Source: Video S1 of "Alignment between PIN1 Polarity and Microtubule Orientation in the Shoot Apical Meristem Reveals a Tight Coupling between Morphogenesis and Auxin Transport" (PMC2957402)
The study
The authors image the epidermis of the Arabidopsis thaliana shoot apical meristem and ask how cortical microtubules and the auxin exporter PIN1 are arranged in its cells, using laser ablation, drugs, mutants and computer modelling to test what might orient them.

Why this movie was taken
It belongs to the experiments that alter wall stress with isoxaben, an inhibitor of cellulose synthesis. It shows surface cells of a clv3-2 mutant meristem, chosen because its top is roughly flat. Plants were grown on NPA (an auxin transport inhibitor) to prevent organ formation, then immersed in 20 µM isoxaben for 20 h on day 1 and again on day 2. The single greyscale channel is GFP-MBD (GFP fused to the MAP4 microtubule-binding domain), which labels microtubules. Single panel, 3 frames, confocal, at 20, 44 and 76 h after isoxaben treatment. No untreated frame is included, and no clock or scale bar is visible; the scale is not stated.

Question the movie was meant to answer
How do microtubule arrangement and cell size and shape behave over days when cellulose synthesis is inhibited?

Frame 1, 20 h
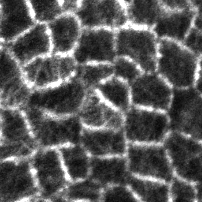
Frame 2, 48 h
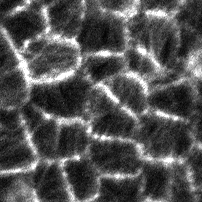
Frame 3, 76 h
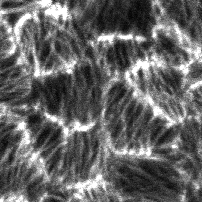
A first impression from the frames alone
Strands end up along, not across, the axis of greater patch stretch. The patch that can be followed stretches more along the short axis of the oval and broad cells. The slanting wall also turns steeper between the second and third frames, which fits that axis stretching more. The steep arrays at 76 h in the broad, triangular and part of the divided cell lie roughly along that same axis. Classically, microtubules and the cellulose they guide lie across the fast-growth axis. With cellulose synthesis blocked, arrays may align with tension or strain but no longer restrain growth along it. The arrays may instead have formed too late to matter. The evidence is a few hand-traced cells and assumes constant scale and viewing angle.

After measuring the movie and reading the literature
Microtubules along the stretch in one cell
In plant stem-cell tissue whose cellulose production was blocked, one of five cells followed throughout clearly stretched more in one direction and its microtubules ended up along that direction; the source paper already reports this pattern and offers an explanation.

The claim is that, after cellulose synthesis is blocked, surface cells of the clv3-2 meristem end with microtubules along, not across, the direction in which they stretched most. Tests that would settle the cause are missing: an untreated time-lapse, stress measurement, tilt-corrected stacks and frames between 44 and 68 h.

Five cells could be outlined at both 20 and 76 h. One, the oval cell, stretched unequally beyond tracing error (1.95 by 1.16, axis 111; P 0.008 or less). Its strands at 76 h lie at 102 degrees, 9 degrees away. The broad cell looks similar (axis 95, array 94) but its bias is within noise (P 0.08-0.35), and triangle, partner and small cell are unresolved. The patch stretched along 108 +/- 23, and 4 of 6 traced arrays lie within that margin. Shuffling arrays among cells gives P=0.033, though it leans on unresolved axes.

Several measurements go against the claim. The cell below the broad cell stretched along 116 while its right daughter's strands lie at 75. From 44 to 76 h the patch has no resolved stretch axis, and from 44 to 68 h it is nearly equal in both directions. The slanting wall's steepening depends on the end points chosen. Removing the patch-wide stretch, as a common tilt would require, leaves the oval at 1.36 (P=0.18 at 4 px error) and the broad cell at 1.10. The images are surface projections, so tilt stays a live rival.

The oval became rounder, stretching across its old long axis. Rounding with geometry-set arrays and arrays following tension predict the same picture. Neither cause was tested.

In the oval, strands were shallow at 44 h (2-23), although it was already stretching along 112. That hints that the final array followed stretch, but it is one cell with weak early contrast.

The source paper reports the finding outright: expansion "to a large extent parallel to the observed microtubule orientations", citing this video, with growth freed along the largest stresses as the proposed reason and a diagram in Figure 5B. The video legend points to vertical elongation with matching bundles. Figure 5E-F shows circumferential bundles in wild type at one time only, and Text S1 does not treat isoxaben. Parallel arrays are also known in untreated meristem boundaries. The result is ordinary relative to its source; only the per-cell numbers and a one-cell timing hint are left.

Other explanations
1. TILT OR PROJECTION CHANGE. For: images are surface projections; a patch ratio of 1.24 would need about 36 degrees of tilt change (inference); oval's remainder after removing the common part is P=0.18 at 4 px; the 68 h panel shows 8 degrees of opposite apparent rotation and little net area change to 76 h. Against: oval remainder exceeds the 2.5 px noise limit. 25% as the whole bias, 55% as part.

2. CELL ROUNDING, arrays set by cell geometry. For: arrays lie 85-89 degrees from the 20 h long axis in oval, broad and small, 76 in triangle. Against: partner's lies 11 degrees from its own. Predicts the same as the main account; 45% as a contributor.

3. ARRAYS TOO LATE TO AFFECT GROWTH. For: steep strands in several cells at 68 h, faint at 44 h; little net area gain after 68 h. Against: 44-68 h not sampled; partner strands look shallow at 68 h and measure 119 at 76 h, so arrays still changed. 50%, compatible with the main account.

4. CHANCE OR TRACING ERROR. Against for oval (P 0.008 or less). Not excluded for the other 4 of 5. 35% for the patch claim.

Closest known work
PMC2957402 (source; passages and Figure 5 opened): nearest. Same movie, same statement, same proposed cause. Left as new: only per-cell numbers with a noise test, and the strand history of one cell.

PMC3871827 (passages opened): untreated shoot meristem with measured growth; microtubules random, oblique, perpendicular or parallel to maximal growth, stably parallel in boundary domains; cites Vinca and Graptopetalum. Same: strands along growth. Differs: no isoxaben passage returned.

PMC3985187 (passages opened): isoxaben increases array order in cotyledon pavement cells, citing the source. Differs: organ; no growth direction in the passages read.

PMC3853581 (passages opened): isoxaben for 4-6 h leaves root meristem arrays transverse and reorients them in elongated cells nearer the growth-terminating zone. Differs: root, hours, no per-cell growth tensor in the passages read.

PMC3886884 (search opening only): model in which stress anisotropy sets fibre direction. PMC5963923 (opened for isoxaben): no match.

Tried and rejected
My first version counted broad as a second resolved cell; the noise test gives P=0.08-0.35, so it is withdrawn.
My first version said oval's excess could not be common tilt; after removing the patch stretch it is P=0.18 at 4 px error, so that is withdrawn.
Unfiltered structure tensor: unstable, dominated by shading and bright edges; replaced by high-pass filtering, checked on synthetic stripes (58 for a true 60).
Slanting-wall steepening: depends on end points.
Triangle: landmarks (ratio 1.50, axis 78) and outline (ratio 1.10) disagree, so not counted.
68 h figure panel: too coarse for a stretch axis.
Left and lower-right cells (arrays 29, 155): growth not traceable, so neither support nor contradiction.

